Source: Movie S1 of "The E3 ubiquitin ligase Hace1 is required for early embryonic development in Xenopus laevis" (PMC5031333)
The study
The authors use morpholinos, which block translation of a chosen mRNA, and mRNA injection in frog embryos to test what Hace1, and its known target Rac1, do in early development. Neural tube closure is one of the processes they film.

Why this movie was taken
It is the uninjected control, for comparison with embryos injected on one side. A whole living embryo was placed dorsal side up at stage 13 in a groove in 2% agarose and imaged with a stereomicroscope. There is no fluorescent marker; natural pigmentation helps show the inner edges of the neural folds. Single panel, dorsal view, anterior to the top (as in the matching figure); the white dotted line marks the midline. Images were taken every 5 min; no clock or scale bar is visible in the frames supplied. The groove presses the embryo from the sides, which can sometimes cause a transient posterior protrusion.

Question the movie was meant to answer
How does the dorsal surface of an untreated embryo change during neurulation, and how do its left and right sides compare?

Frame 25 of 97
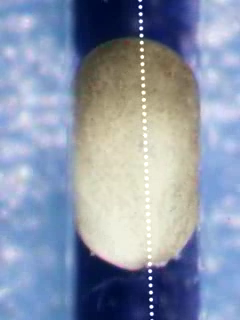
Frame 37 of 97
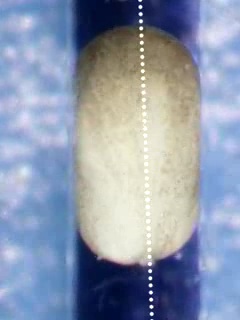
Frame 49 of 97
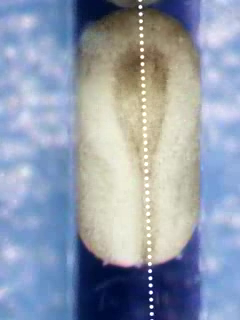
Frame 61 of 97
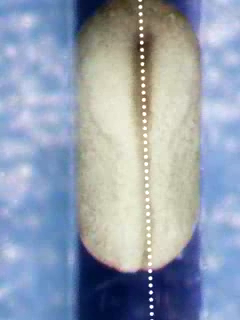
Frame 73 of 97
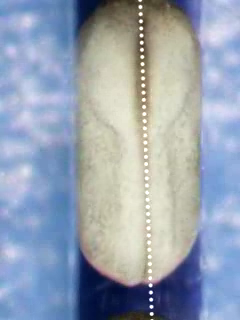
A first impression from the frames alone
The flanking head ectoderm turns pale as the plate darkens. Seen: at frame 39 the dorsal head surface is brown almost to its lateral edges. By frames 47-53 the areas beside the plate are pale, while the plate is much darker and narrower. The notes explain the darkening but not the paling. Inference: the pigmented area may have been mostly plate that was gathered in. Alternatively, epidermal cells may widen their apices and dilute their pigment as they are pulled medially, pale tissue may move up from the flanks, or the rising folds may reflect more light. Apical widening would bear on the dispute over whether epidermis pushes or is pulled.

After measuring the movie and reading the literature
Pale skin slides in beside the closing brain
In one untreated frog embryo the sides of the head turn pale for about two equal reasons: brown tissue there moves off toward the midline while already paler tissue slides in behind it, and the arriving tissue itself looks brighter, which turning toward the light could explain.

Untested first: cells are not resolved, no marker shows which tissue is plate or epidermis, and lighting was not varied. Pigment dilution by apical widening therefore cannot be tested, nor can the movie say whether epidermis pushes or is pulled.

The observation holds. In the one untreated embryo both head flanks brighten by about 43 levels between frames 39 and 54 and lose their brown tint as the plate darkens, while the background is steady. Paling is already under way by frame 30, so frame 39 is its middle.

Part of it is a change of which tissue is there. Kymographs show brown flecks converging on the midline with a pale sheet behind them. Tracked back, flank tissue of frame 53 lay about 25 pixels further posterior and 12-13 further lateral, and was already paler than what it replaced. This gives 57% of the gain on the left and 50% on the right. About half of the brown head pixels (43-63%) end in the dark plate, few end pale. Two of the first reader's guesses, plate gathered in and pale tissue arriving, are supported.

The rest is brightening of the same tissue, about 20 levels. Trunk flank, already pale, brightens by 10-22 levels too. On a synthetic cylinder that only rotates inward, shading alone brightened tracked tissue by 1.12, like the 1.10-1.14 seen, though that value depends on the shading assumed. The same test inflated stretch to 1.37-1.48 when none existed, so the apparent head stretch of 2.0-2.9 is not reliable.

The other movies give a mixed answer. In S2 the flanks pale and the injected side, with its delayed fold, does so about eight frames later; transport is 13 of 27 levels on one side and 27 of 43 on the other. In S3, where the plate starts pale and the sides brown, there is no net flank paling. Paling thus occurs in two of three embryos and appears to depend on the starting pigment pattern.

The source paper shows the change in Fig. 4b without comment and measures only fold distance. The biology beneath it is known: in live Xenopus, superficial ectoderm beside the plate moves medially and its cells enlarge (PMC9340557). What remains new is only the pigment appearance. Its use is a caution: colour at a fixed place on a neurula is not pigment per cell.

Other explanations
1. Epidermal apical widening dilutes pigment. For: apparent head stretch of 2.0-2.9, above the synthetic bias of 1.37-1.48; surface ectoderm cells are known to enlarge (PMC9340557). Against: brightening hardly follows stretch, and shading alone gives x1.12 under the assumed model, the same as observed. Cells are not resolved. Main cause: about 0.07; some contribution: about 0.4; untestable here. 
2. Shading or reflection from turning or rising tissue. For: trunk flank brightens as much, synthetic test. Against as sole cause: converging streaks and tissue already paler before arrival. Main cause: about 0.25; contributor: about 0.85. 
3. Exposure or white-balance drift: rejected by flat agarose. Block-coded chroma steps near frames 30, 45 and 60 mean blue/red is only supportive. 
4. Forward elongation of the embryo in the frame (anterior edge at x 110-130 moves from row 28 at frame 37 to 18 at frame 45): real, and included in transport as measured at a fixed place.

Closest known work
PMC9340557 (opened): live Xenopus imaging with single-cell tracking; surface ectoderm moves medially with the plate, its speed rises sharply in apical constriction, area of superficial cells next to the plate increases (n=100 cells per time point), movement judged passive. Same: medial movement of ectoderm beside the narrowing plate. Differs: fluorescent cell-level data; a search for 'darker' and 'melanin' and for 'pigment' in it brought up no passage on pigment. Left as new: only the pigment appearance and its rough split, in 2 embryos. PMC5106510, PMC10733383, PMC12448316: search openings only, not opened. PMC5031333: source, opened.

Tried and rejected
Exposure drift: rejected. Blue/red as illumination-free pigment: limited by blocky chroma and blue rim light. First S2/S3 windows fell partly outside the embryo, replaced. ILK flow failed on many head points. Stretch against brightening did not separate dilution from shading, and the synthetic test showed why. A check returned nothing; its tests were rerun as checks, without the forward-backward filter. My first statement that transport was a little over half on both sides was narrowed after a check.

